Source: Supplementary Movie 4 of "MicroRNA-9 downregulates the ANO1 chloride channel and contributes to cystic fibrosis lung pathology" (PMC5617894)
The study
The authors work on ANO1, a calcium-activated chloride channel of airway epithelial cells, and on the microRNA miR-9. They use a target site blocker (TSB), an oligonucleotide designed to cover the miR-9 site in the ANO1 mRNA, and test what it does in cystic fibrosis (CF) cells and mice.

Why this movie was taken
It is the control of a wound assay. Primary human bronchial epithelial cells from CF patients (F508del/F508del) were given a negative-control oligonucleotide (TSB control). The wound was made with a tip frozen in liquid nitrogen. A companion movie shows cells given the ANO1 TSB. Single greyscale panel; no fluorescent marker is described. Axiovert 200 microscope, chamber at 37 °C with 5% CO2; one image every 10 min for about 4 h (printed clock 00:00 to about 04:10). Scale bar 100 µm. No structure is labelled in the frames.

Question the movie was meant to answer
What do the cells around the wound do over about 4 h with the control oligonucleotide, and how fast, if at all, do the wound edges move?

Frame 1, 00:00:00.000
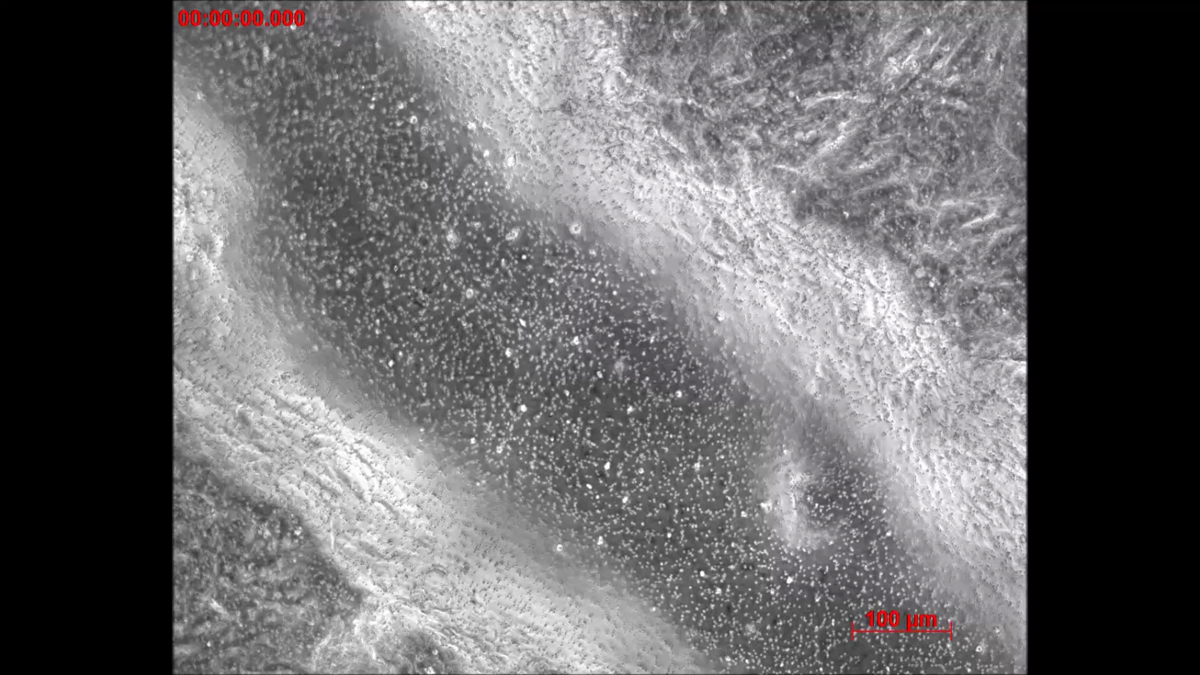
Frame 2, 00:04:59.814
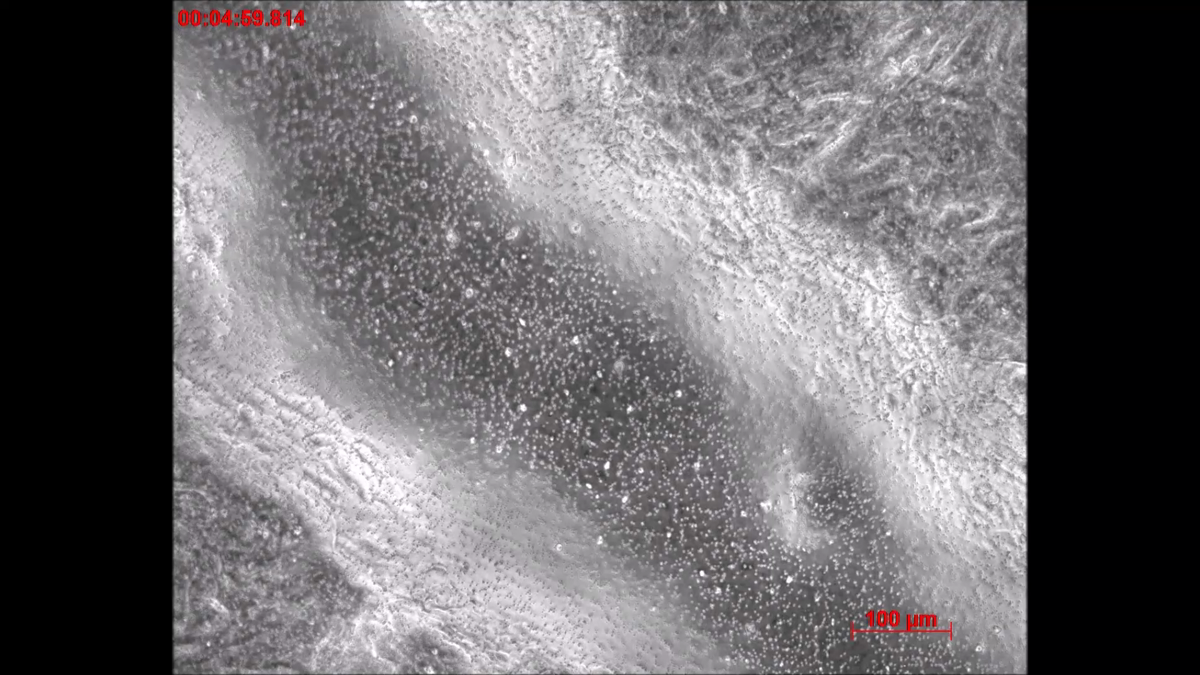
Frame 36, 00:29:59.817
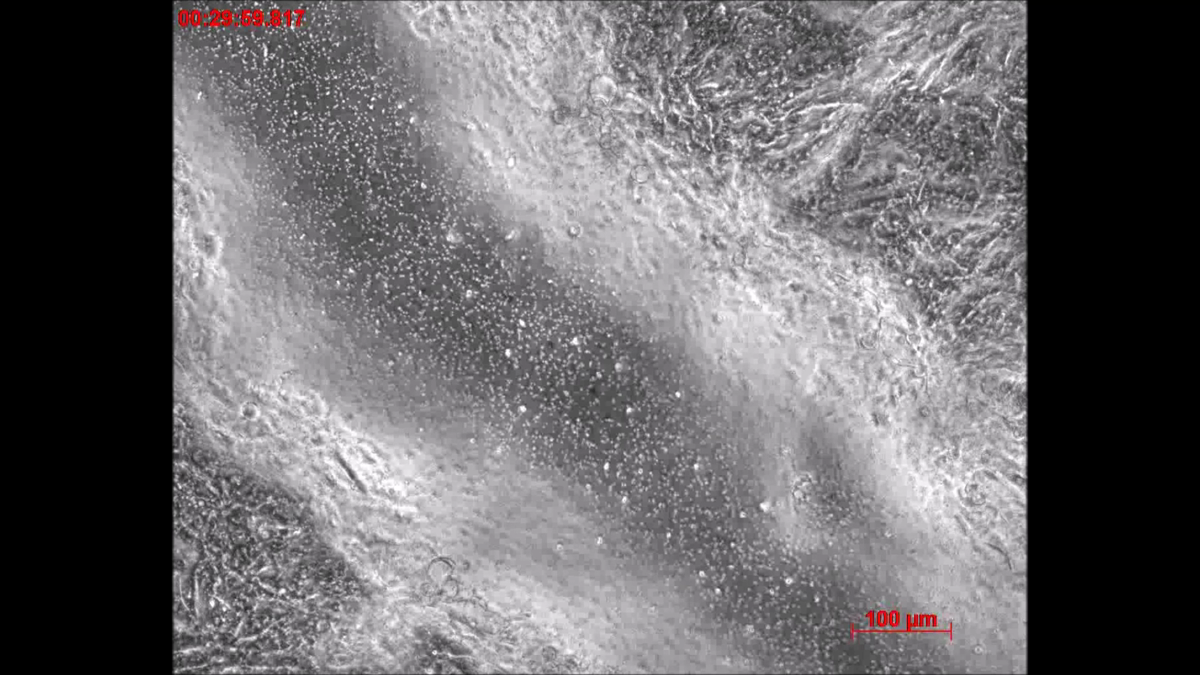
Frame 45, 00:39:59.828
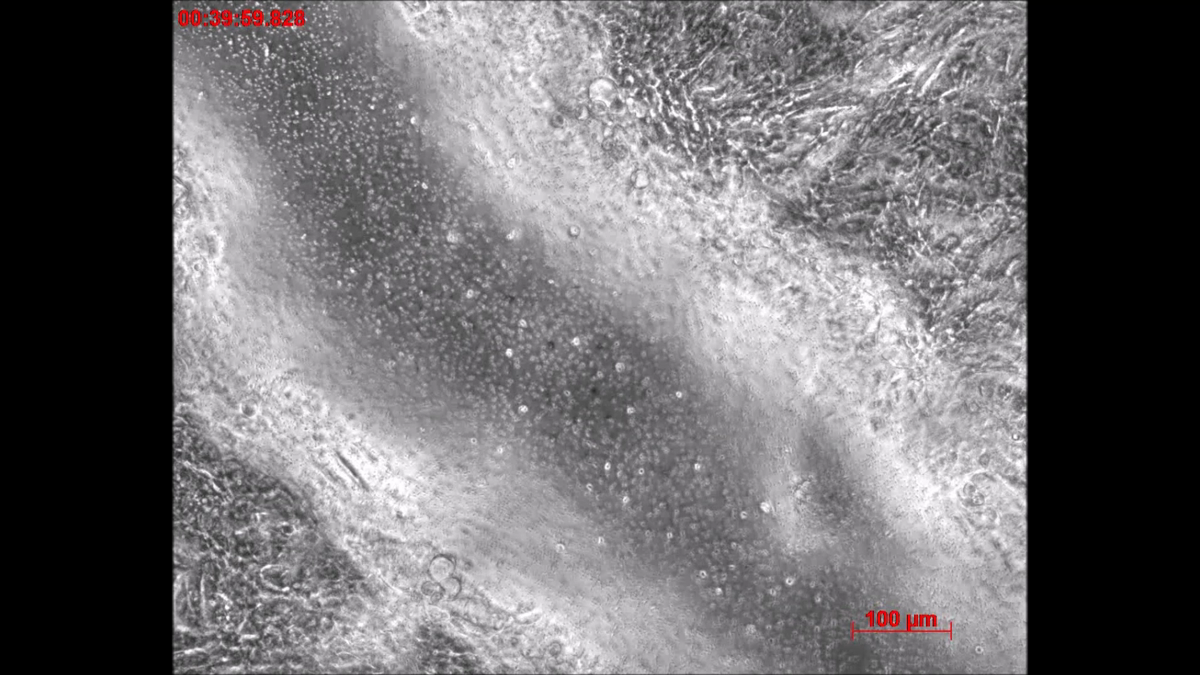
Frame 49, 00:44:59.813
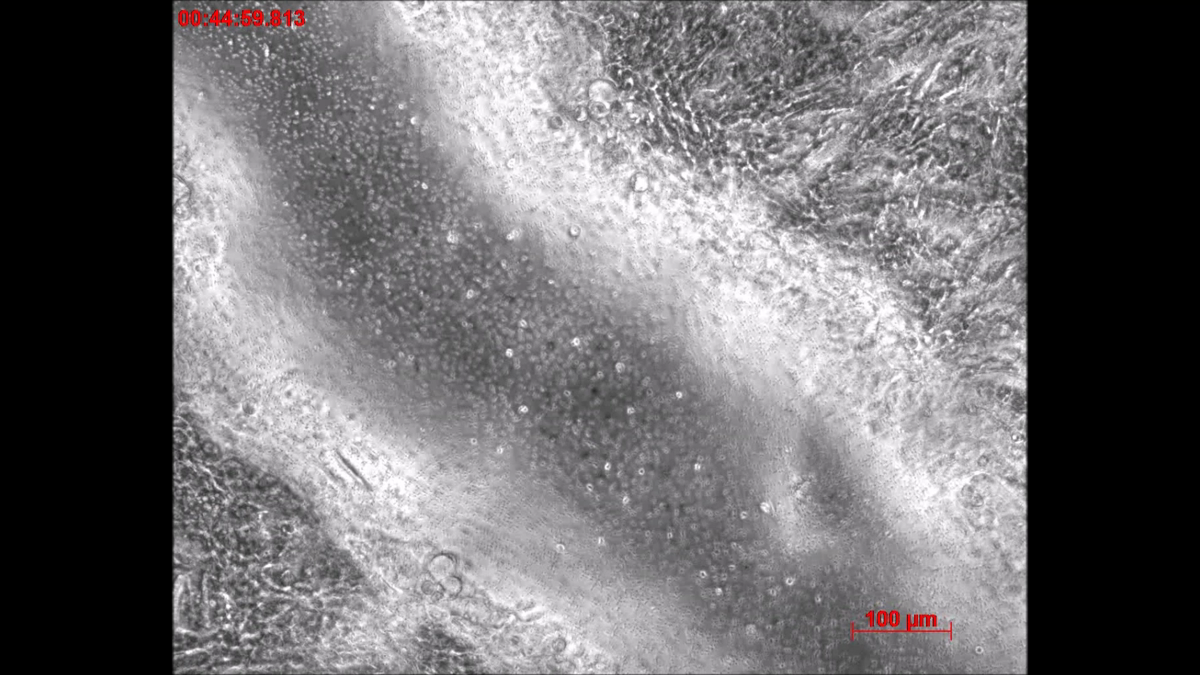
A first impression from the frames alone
The apparent wound edge may partly report surface liquid, so strip width could be sensitive to ion transport. Frames: the diffuse bands spread tens of µm within minutes, later draw back while the tissue behind them advances, and pass over specks and loose bodies without moving them. Knowledge: ANO1 carries chloride and can drive fluid secretion, and airway epithelia set the depth of their surface liquid. Inference: the bands may follow a meniscus or a film of varying depth. An oligonucleotide that changes chloride secretion could then change the apparent gap without changing migration, which would confound a comparison of control and ANO1 TSB based on strip width. The spread and retreat may also be rewarming, wetting or focus with no link to secretion.

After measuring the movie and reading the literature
Wound edges partly track optics, not cells
In both airway-wound movies the pale border that looks like the cell front sweeps in, draws back and comes in again while the tissue behind keeps advancing, so the measured gap is partly an optical effect; a surface liquid film is the likely but unlabelled cause, and a link to chloride secretion is untested.

What cannot be tested comes first. No movie labels liquid or membranes, and none shows a frozen filter without cells or a blocked channel. A surface film is an inference; a link to chloride secretion is untested.

A frozen tip leaves a dark strip of bare filter between airway cell sheets. The paper draws its wound edges where dark meets pale (Fig. 5e). In the control that limit is not a faithful cell front. The gap falls from 241 to 182 µm in 25 min, reopens to 239 by 85 min, then closes to 171. Thirteen of 16 edge samples go in and back. Meanwhile 35 of 36 tissue trackers behind the edge keep moving inward. The specks beneath the swept zone are unchanged. A refocus at 55-60 min accounts for 17 of the 57 µm of reopening, and focus was already drifting.

The companion movie, ANO1 TSB, repeats the dip in 13 of 16 samples, with a smaller rebound. It then shows one event the control lacks. From 185 to 220 min all 16 samples jump inward by 23-31 µm, while tissue moves a median 2.5 µm on the left and 10.8 on the right. Over the same images the halo around one debris particle vanishes though the particle stays. A change in a film or gel surface would explain both; crawling cells would not.

Several results weaken this. Sharpness falls during the jump and correlates with the halo (0.83). Twelve earlier images as blurred kept the halo, but defocus direction was not matched. Before 170 min halo and width run opposite (-0.80), and the control halo follows its band weakly. The jump follows a stage shift at 170-180 min, so disturbance may have caused it.

By bands the treated wound closes faster, 0.53 against 0.28 µm/min. Tissue behind gives 0.31 against 0.40, or about equal in the outermost tissue. Control band closure depends on threshold. This is one movie per arm, and tissue behind is not the leading edge. The paper's separate cell-line gap assay, with visible fronts, also finds an effect of about 1.4-fold (Fig. 4d). The published migration result is therefore not overturned; the edge used in these two movies is unsafe.

The paper reports neither the excursion nor the confound; peer review asked about the assay but not its optics. The nearest known work, the meniscus effect (PMC10082838), supplies the optics. New is its apparent entry into a wound readout, in two movies.

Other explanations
(a) Focus/handling alone: FOR, 17 µm step at the 55-60 min refocus, sharpness loss and stage shift at the Movie 5 jump. AGAINST, the first 59 µm of control narrowing occurs at near-constant strip sharpness (10.9 to 10.7), and large Movie 5 focus steps move the limit under 3 µm; other focus steps there (10, 25, 55 min) accompany -7.0, -8.7, +5.3 µm, so it contributes. 0.15.
(b) Thin cell spreading and retraction: FOR, pores could show through lamellae. AGAINST, 35 of 36 trackers behind advance, and a particle halo goes with the later jump. 0.1. The slow control closure after 85 min may well be true migration: 36 of 36 trackers move inward, median 32 and 28 µm.
(c) Gel, mucus or cell debris spreading after freezing, or tissue-ridge shape: also a sloping refractive layer; a gel could explain the halo. 0.12.
(d) Filter bending or rewarming: FOR, early transient in 2 of 2 movies. AGAINST, local halo and local bands. 0.03.
(Options a-d and the 0.6 for liquid sum to 1.)
(e) Sub-case of liquid, secretion raised by ANO1 TSB: FOR, jump only in the TSB movie. AGAINST, n = 1, sudden, soon after a stage shift. 0.1.

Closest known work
Nearest: PMC10082838 (opened), the meniscus effect: a curved medium surface displaces the annulus image and gives brightfield-like areas. Same optics; differs in being well-scale and not a wound assay. What is left as new: a moving edge of this kind apparently entering a frozen-wound migration readout, in 2 movies.
PMC5581193 (opened): wounded air-liquid airway cultures, CFSE used to separate cells from membrane pores; recognises poor visibility, not moving optical edges.
PMC12701019 (opened): surface-liquid height by reflection confocal, central positions to avoid meniscus effects; no wounds.
PMC3360607 (opened): calcium-activated chloride secretion raises surface-liquid height in CF epithelia; makes the secretion limb plausible only.
PMC7392015 (opened): intracellular chloride changes migration in 16HBE; supports a true migration effect.
PMC7991799 and PMC11972447 (abstract only): scratch-assay segmentation errors; meniscus compensation.

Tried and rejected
Contrast inversion of the same pores as the band passes: not shown, correlations stay mostly positive; only population skew differs.
Control debris halo mirroring the band: weak (r = 0.36).
Halo tracking width throughout Movie 5: false before 170 min (r = -0.80).
One net closure value for control: rejected, threshold-dependent.
My first wording that tissue rates are similar: depends on distance from the edge (0.42 outermost; 0.31 with wider sampling).
First segment of Movie 5: mis-segmented by the debris halo, excluded.
Left inner tissue bins of Movie 5: stationary filter texture, so left tissue rate there may be underestimated.

